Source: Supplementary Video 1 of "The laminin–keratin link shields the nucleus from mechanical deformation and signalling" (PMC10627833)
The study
The authors use human breast epithelial cells (MCF10A) to ask how attachment to laminin through integrin β4, which connects to the keratin network, affects cell mechanics and responses to substrate stiffness. They compare cells overexpressing wild-type integrin β4 with cells overexpressing a mutant (R1281W) that binds the linker plectin less well.

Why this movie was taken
It shows the wild-type condition. A single live cell sits on a circular laminin pattern (30 µm diameter) on soft silicone (PDMS, 12 kPa). It was co-transfected with Lifeact-GFP (actin) and keratin 18-mCherry (keratin filaments). Spinning-disc confocal; fluorescence is grey. The panels are not labelled; from the caption order, left is probably actin and right keratin. Overlaid arrows are local velocities from particle image velocimetry between successive images; colour runs from white (1.5 nm/s) to blue (5 nm/s), reference arrow 20 nm/s. Images were taken every 4 s; no clock is printed. Scale bar 20 µm.

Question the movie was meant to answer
Do the actin and keratin signals move within the cell, and if so where, in which direction and how fast?

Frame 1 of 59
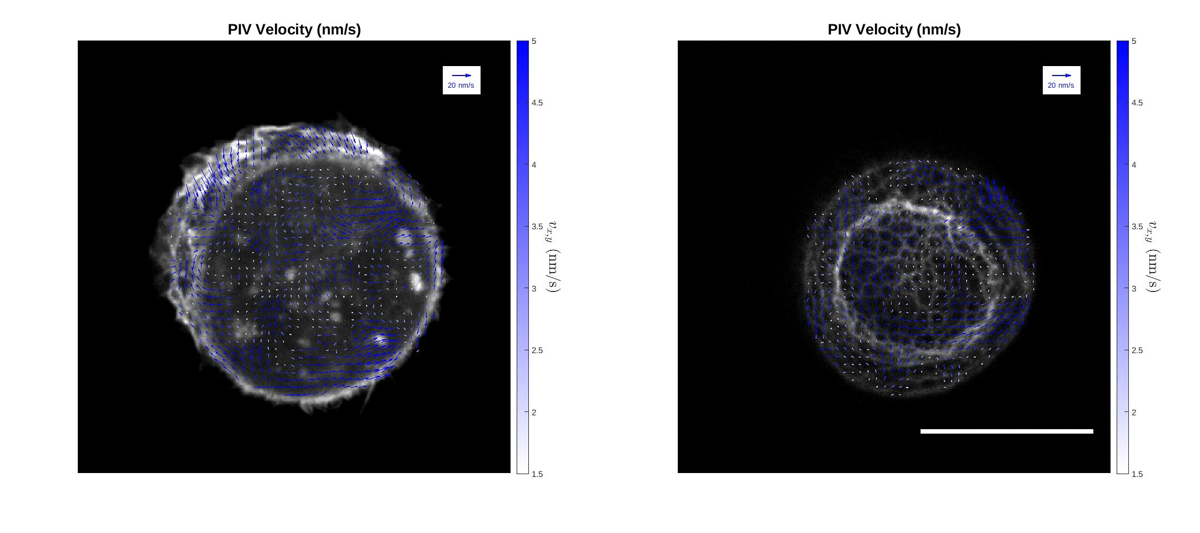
This breast epithelial cell is confined to a laminin disc, with actin generating most of the force at its edge and a keratin network spanning its interior. In epithelial cells generally, actin polymerises at the margin, and myosin contraction and membrane resistance drive it inward as retrograde flow. Laminin is bound by integrin α6β4, which plectin links to keratin, and by integrins such as α3β1, which couple to actin. The movie tests whether both networks move when the β4–plectin–keratin link is strong.

The cell is already spread and round, about 33 µm across. Actin (the presumed Lifeact panel) is concentrated in a ruffled cortical rim, broadest along one arc, where protrusion is probably most active. There the velocity arrows point mostly inward at roughly 10–20 nm/s, as retrograde flow would. Elsewhere along the rim many run along the edge, and in the dim interior they are mostly smaller and less consistent in direction, so some may be noise.

Keratin forms a closed mesh set off-centre within the actin margin: it ends 4–5.5 µm inside the ruffled arc but only about 1 µm inside the thin rim opposite, so the ruffles are largely free of keratin. Its dense ring probably cages the nucleus, with a looser web outside. Keratin arrows are generally short, the larger ones lying in the outer web. Later frames must show whether the structures themselves move as the arrows say, and whether keratin follows actin.

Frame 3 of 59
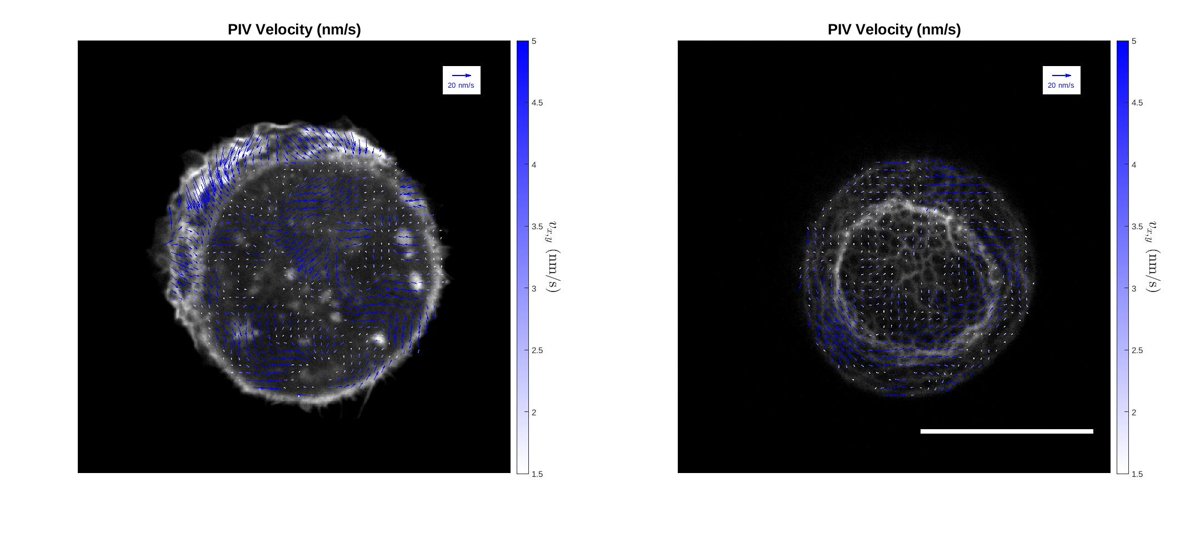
The actin folds of the ruffled arc shift radially, but they and the arrows disagree about direction. The arrows still point inward and persist across intervals at about 10–20 nm/s, which supports a real radial flow over noise. Yet from one displayed frame to the next the folds creep outward, from the inner border of the arc toward the margin, at roughly 40–60 nm/s, or 0.3–0.5 µm over these 8 s. The companion movie of the mutant cell shows no such conflict: there actin and arrows both run inward. The likeliest explanation is that this movie displays its images in reverse order, so that actin really travels inward as retrograde flow. Ruffles moving centripetally before fading are known in keratocytes (PMC11507850). A sign error in the arrows cannot be excluded.

The outline hardly moves, so assembly at the margin is probably roughly balanced by transport and disassembly.

Interior actin shows no such persistence: patches of coherent arrows change place and direction from one interval to the next, while the bright actin clusters stay nearly fixed. The edge-parallel motion along the thin rim opposite the ruffles has also weakened, so it was not a steady circulating flow.

The keratin ring holds its shape and position over 8 s. Faster patches in the outer web shift between sectors; any slower keratin transport will need a longer interval to show.

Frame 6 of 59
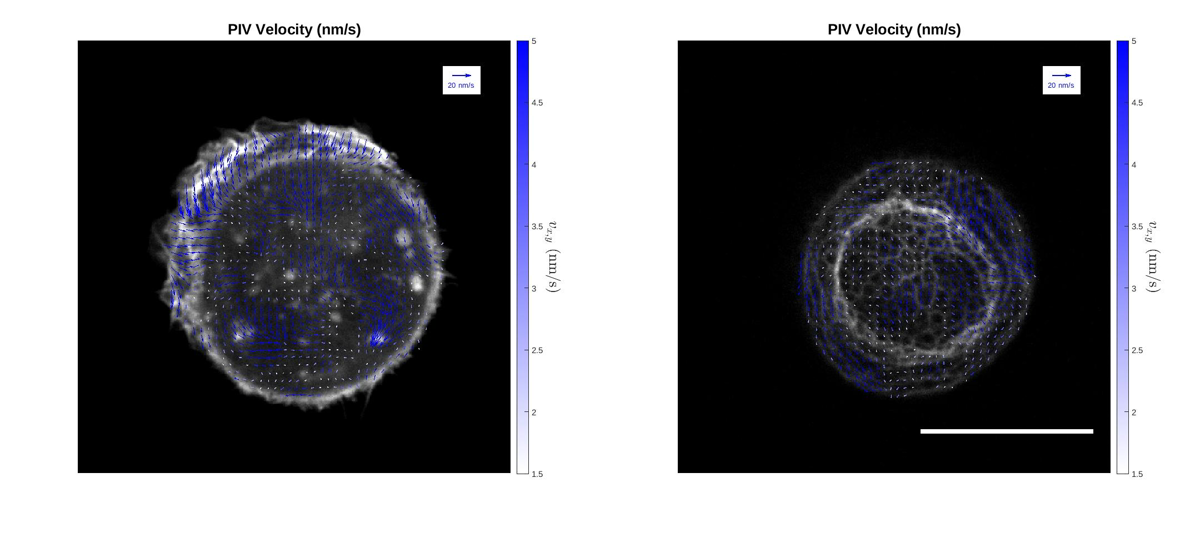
Actin keeps moving radially through the ruffled arc, and the velocity field now looks more uniform: arrows point toward the cell interior through each interval, still roughly 10–20 nm/s. In the displayed order the folds again slide the other way, outward, at about 40–60 nm/s, so the motion is real but the images probably run backward. The ruffle folds change shape within these 12 s while the cell keeps its outline, so the margin is remodelled without net spreading. Arp2/3-driven assembly with myosin pulling is a likely engine, though neither is labelled.

The interior actin clusters stay in place and most keep their brightness. The cluster near the lower right margin only seems to dim, because dense arrows cover it in the last frame; those arrows have no matching displacement beneath them, so they do not show transport.

The keratin ring remains in place. In the outer web, fast patches jump between sectors and change direction, ending beside the upper right of the ring. Such switching fits flexing filaments or measurement noise, and shows no sustained flow matching actin's over 12 s.

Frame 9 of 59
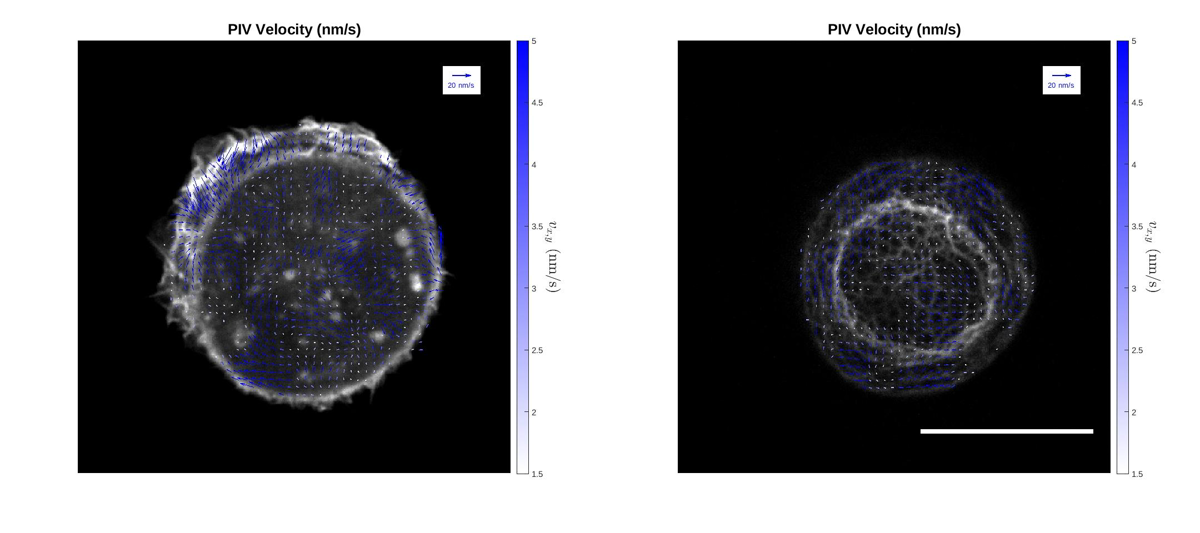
The measured actin flow becomes uneven along the ruffled arc, so the uniformity noted earlier was temporary. The upper-left sector keeps strong inward arrows through every interval, still roughly 10–20 nm/s. On the left flank they shorten and lose their common direction, and at the top they are shorter by the end. The folds themselves keep sliding outward in the displayed order: optical displacement slows somewhat on the left flank but not at the top, so there the shorter arrows do not mean that actin has stopped. Local differences in assembly, myosin pulling or adhesion could slow the flank; ruffles folding out of the focal plane could also weaken the measurement.

In these frames folds seem to emerge from a bright actin band at the inner edge of the arc. If the order is reversed, this band is where inward-moving actin arrives and is probably bundled or disassembled. Inside it, most clusters stay put while the lower-left one becomes more diffuse, and velocity patches again change place and direction.

Keratin keeps its ring, and faster patches in the outer web still show no lasting direction.

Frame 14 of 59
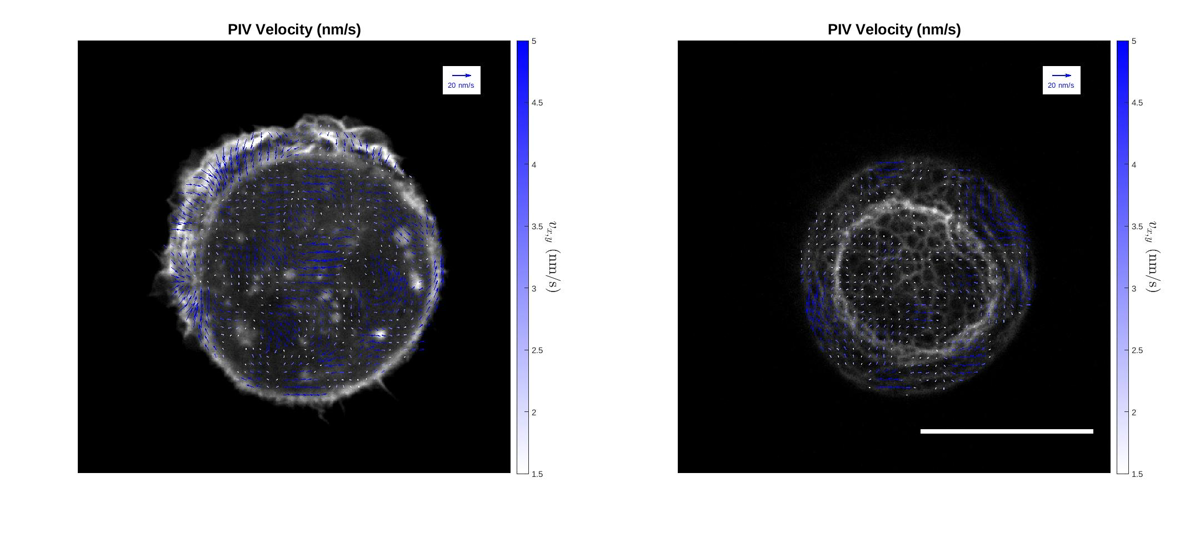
The cell restores ordered radial motion on its left flank, where the arrows had faltered. They stay weak there for the first few intervals, then lengthen and point inward over the last two, while the upper-left sector keeps inward arrows at roughly 10–20 nm/s. The folds continue outward across the arc in the displayed order, so the flow persists and waxes and wanes locally, probably as assembly, myosin pulling or adhesion varies. The left-flank ruffles become brighter and more continuous, and those at the top open into looped folds, so the margin remodels without net spreading.

Edge-parallel arrows return along the thin right rim, peak midway and then fade. Sliding cortex is possible, but motion along a smooth edge is hard to measure.

Interior actin still lacks a steady direction, and its clusters hold position.

Keratin keeps its ring, and faster patches again move between outer-web sectors. Beneath the ruffled arc, however, the outer web now lies 0.2–0.3 µm nearer the margin than at the start. This displacement has the same displayed direction as actin's but is far slower, a first sign that the web is not fixed.

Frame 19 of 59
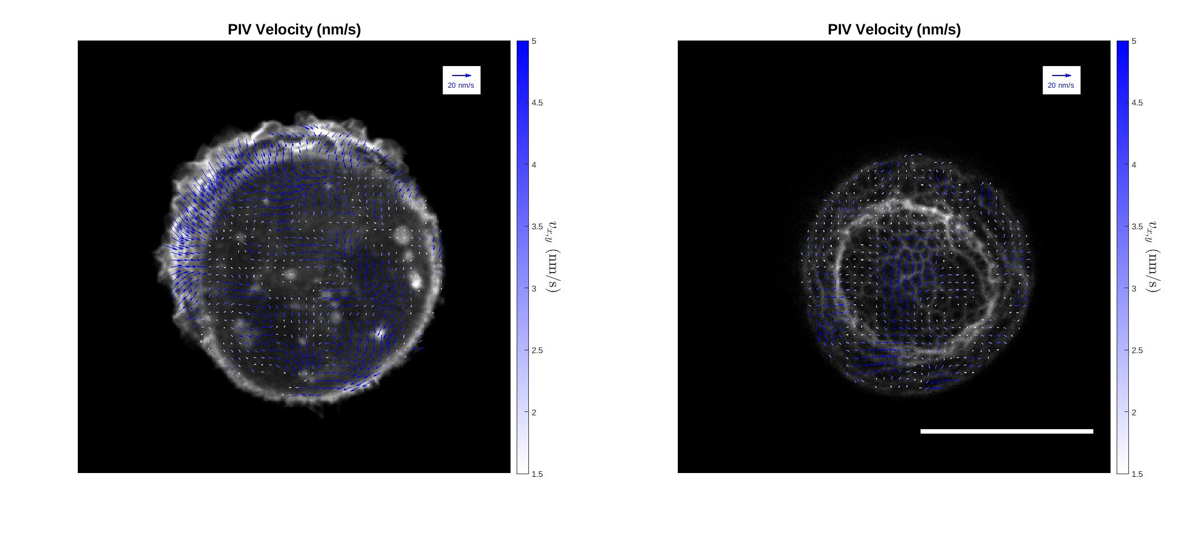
The cell shows radial actin flow along a more continuous stretch of its ruffled arc. The left flank sustains the arrows it had just regained, and by the last interval they point inward from there through the upper left toward the top, still roughly 10–20 nm/s. The earlier lull was therefore local and temporary. In the displayed order the folds keep sliding outward, and the looped folds at the top become a scalloped fringe along the margin. If the images run backward, the same change is a scalloped protrusion opening into loops as its actin joins the inward-moving network. A thin lower-right spike, about 2 µm long, disappears within roughly 8 s. That is far faster than the actin flow, so it more likely changed by growing, recoiling or tilting through focus.

Interior actin clusters remain in place while velocity patches keep changing around them, so steady transport is still confined to the periphery.

Keratin keeps its ring. Fast patches now also appear inside it, first at the lower left and finally in the central mesh, without a visible change in the mesh itself; filament flexing or noise could explain them.

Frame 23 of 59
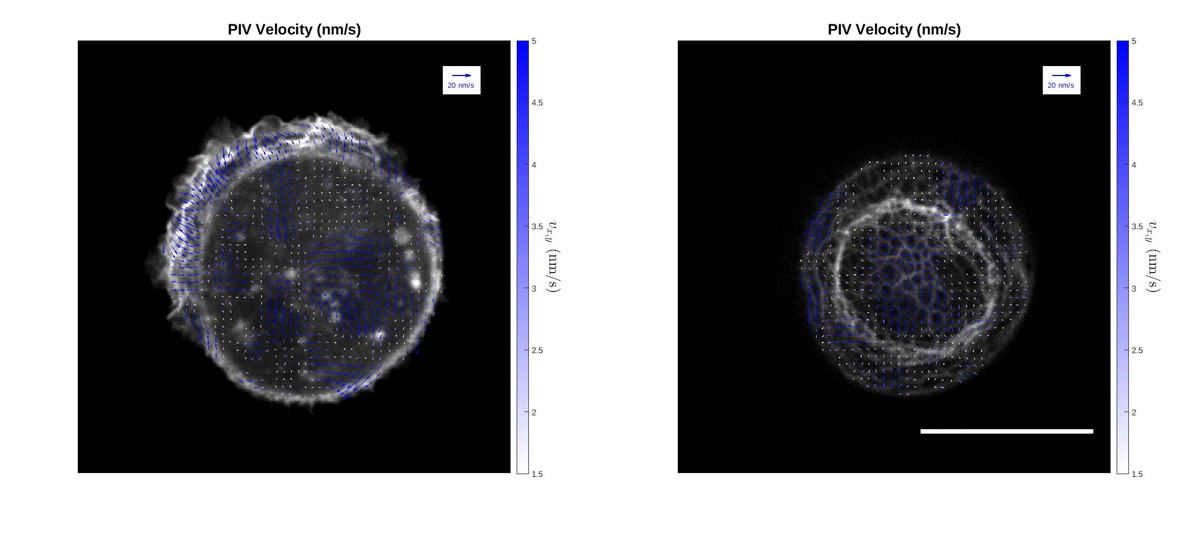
Actin at the margin fans outward into faint veils at the upper left, whose edge advances by about 1 µm in roughly 12 s, while arrows along the left flank and upper left hold an inward direction at roughly 10–20 nm/s. At the top, arrows slant along the margin at first, then turn inward again. At the lower-left end of the arc the fringe splays into thin spikes partly separated from the rim. Folds behind the veils move outward too in the displayed order. Read backward, a thin protrusion withdraws and its actin gathers into the folds that feed the inward flow; folds tilting through focus could look similar.

The ordered motion still ends near the bright band at the inner edge of the arc. Inside it, velocity patches keep changing direction while clusters hold position.

Keratin keeps its ring, and faster motion recurs in the left outer web and in the inner mesh. Beneath the upper-left and top ruffles the web has now shifted about 0.4 µm toward the margin since the start, and the ring there 0.1–0.2 µm. Keratin therefore creeps in the same displayed direction as the neighbouring actin, although this cannot yet separate coupling from a slow shift of the cell body.

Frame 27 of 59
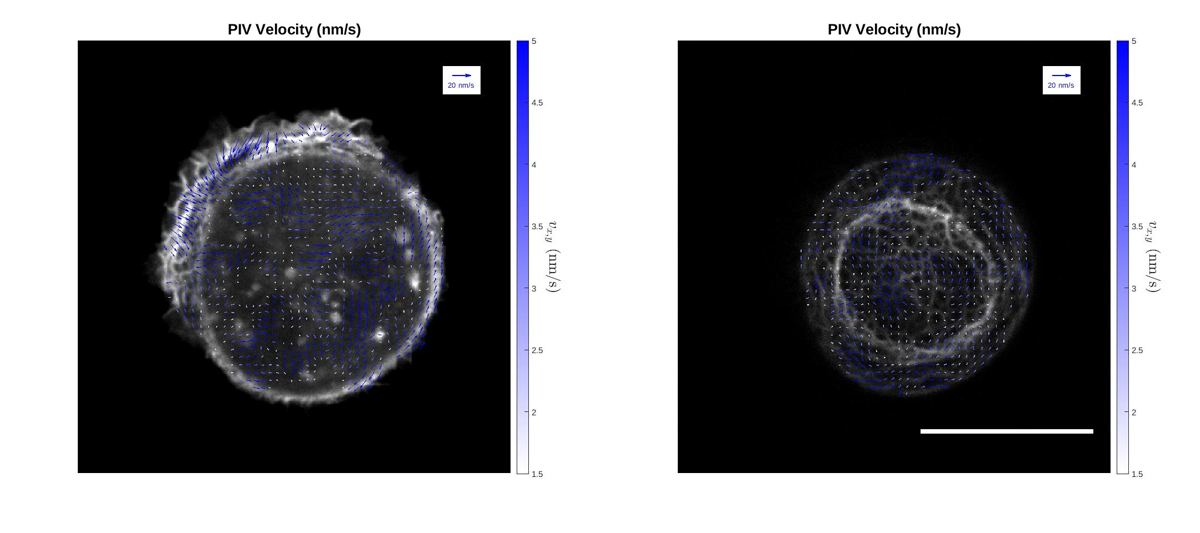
The measured radial flow stays strongest at the upper left, where arrows point inward throughout and are longest by the end, roughly 20 nm/s. Lower on the left flank they weaken in the last interval as the ruffles open into small loops, so that sector wanes again. At the top, motion first runs strongly along the margin, then shortens and loses a common direction while the looped fringe extends outward by roughly half a micrometre. The folds behind it also move outward in the displayed order. Advancing fringe and sliding folds therefore look like one continuous movement; if the order is reversed, the fringe is drawing back with the actin behind it. Ruffles unfolding into focus could contribute. The splayed spikes at the lower-left end give way to a faint veil.

Interior actin clusters hold position with little change in brightness, while velocity patches keep reorienting, so the interior again shows no steady transport.

Fast keratin patches recur in the outer web and inner mesh, but the mesh keeps its pattern and the ring its shape. The web's slow shift toward the ruffled margin is too small to see over these 16 s.

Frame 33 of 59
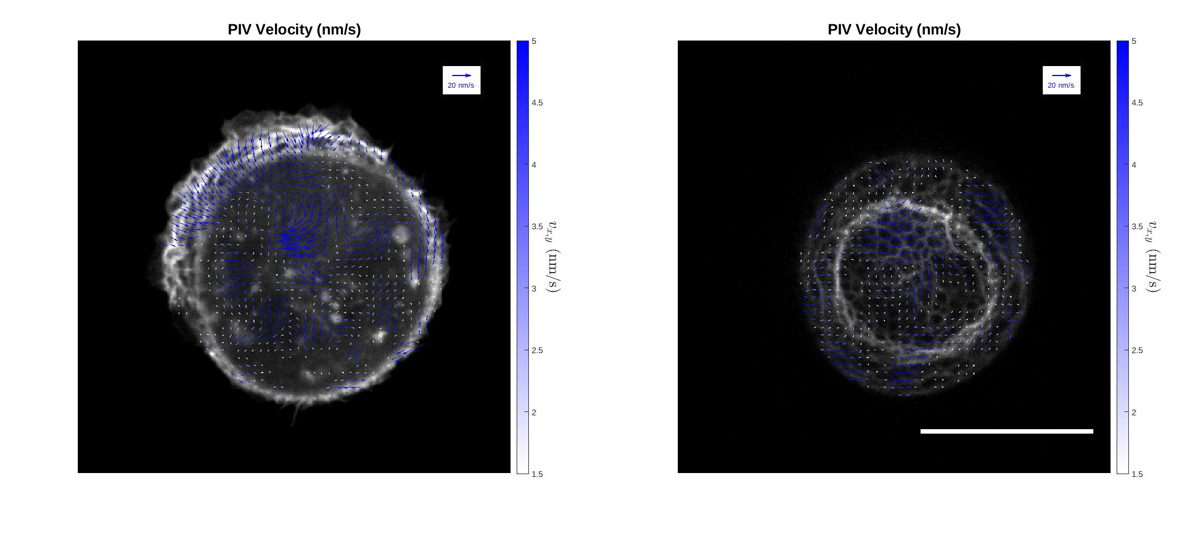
The arrows again point inward over most of the ruffled arc. On the left flank they recover and spread down it until about 16 s into the interval, then slacken in its lower part as the ruffles open into bright loops. At the top they turn inward and lengthen to roughly 10–20 nm/s. The margin changes abruptly next to this: an upper-left veil retreats by over 1.5 µm within about 16 s, while a new veil nearer the top advances by about 1 µm outside a brighter fold. The fold moves outward with it in the displayed order; read backward, a thin sheet is being drawn in toward the fold.

At the bottom margin a spike 2–3 µm long appears within 4–8 s and at once starts to pivot about its base, so it is probably a filopodium sweeping through the focal plane.

A strong velocity patch develops near the cell centre but changes direction each interval with no moving structure beneath it. A bright cluster near the right margin is clearly losing intensity in place, which favours turnover or focus over transport.

Keratin's ring keeps its shape, but over about 2 min its arc-side wall has moved 0.2–0.3 µm toward the ruffles and the outer web there about 0.6 µm, roughly 5 nm/s. The web opposite has moved slightly inward, so part of this is a shift of the whole network.

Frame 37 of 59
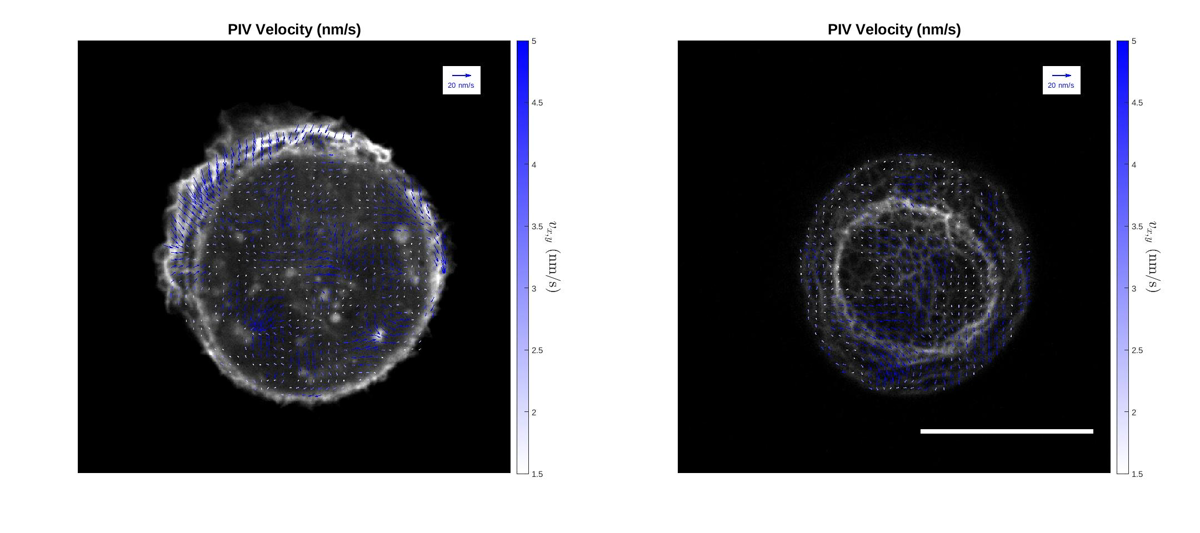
A veil at the upper left and top spreads outward ahead of the bright actin fold at about 60 nm/s, while arrows beneath it point inward at roughly 10–20 nm/s. The arrows strengthen again down the left flank, where the slackened stretch recovers. At the top, the tangled folds resolve into one smoother bright band, and most inward arrows there end up shorter. Veil and fold both move outward as displayed. Read backward, the veil is a lamella-like sheet being withdrawn while its actin condenses behind it, as expected of a ruffle. At the arc's right end the ruffle condenses into a bright loop.

The bottom spike swings about its base, from one side of the radial direction to the other through more than 70° over about 16 s, and is gone in the last frame. It therefore pivots rather than simply shortening, probably leaving the focal plane.

Edge-parallel arrows along the right rim persist, but sliding cortex remains uncertain. The strong central velocity patch is largely gone 4 s later and others appear elsewhere. The cluster near the right margin almost disappears in place, supporting turnover or a focal change over transport.

Keratin's fast patches leave the upper inner mesh and recur in the lower web. They change place too quickly to account for the slow shift of the web toward the ruffles.

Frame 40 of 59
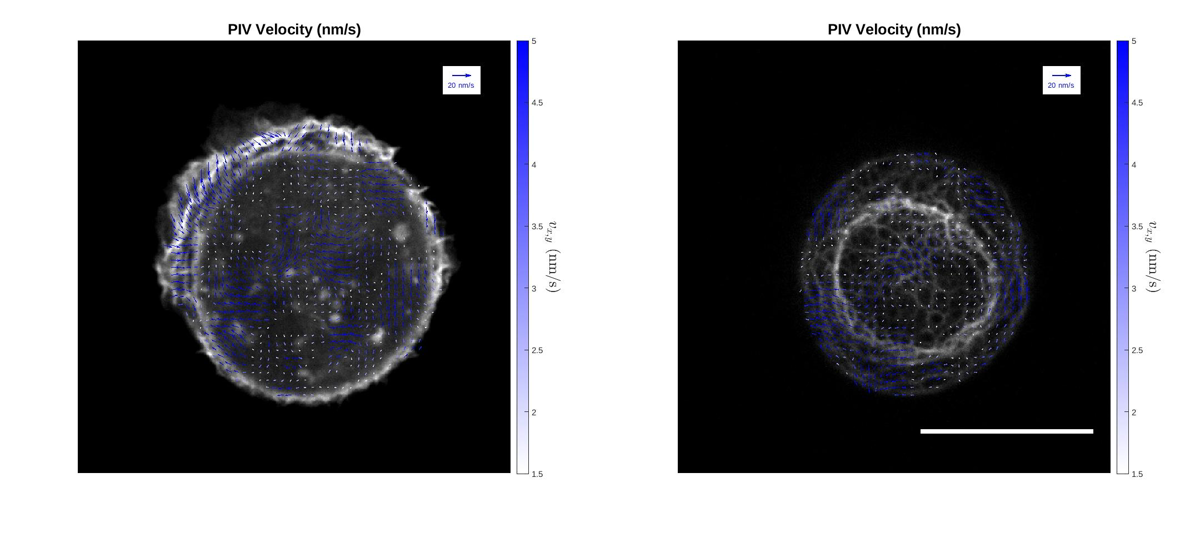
The upper-left veil reaches its farthest extent, about 3 µm beyond the bright fold, and becomes very faint, so actin there is probably a thin sheet lifting away from the imaging plane. Arrows at the upper left still point inward at roughly 10–20 nm/s, opposite to the displayed outward creep of the folds. On the lower left flank the arrows slacken for about 8 s, then return as a uniform inward set in the last interval. The smooth band at the top buckles and splits into strands with dark gaps, and arrows there end up slanting along the margin, so that band was probably a transient fold rather than a stable bundle.

Short spikes become clearer on the upper right rim, and the right margin now bulges about 1 µm farther out than in the first minute. The cell is therefore protruding modestly outside the main arc as well. Strong edge-parallel motion there is gone within 4 s, which weakens the case for sliding cortex.

Most interior actin clusters hold position as velocity patches reorient around them, but the one near the right margin has faded out.

Keratin's fast patches spread through the left and lower-left outer web in the last interval, when adjacent actin also moves faster. That could be mechanical coupling, but the right web speeds up too, so a shared focal or whole-cell shift is possible.

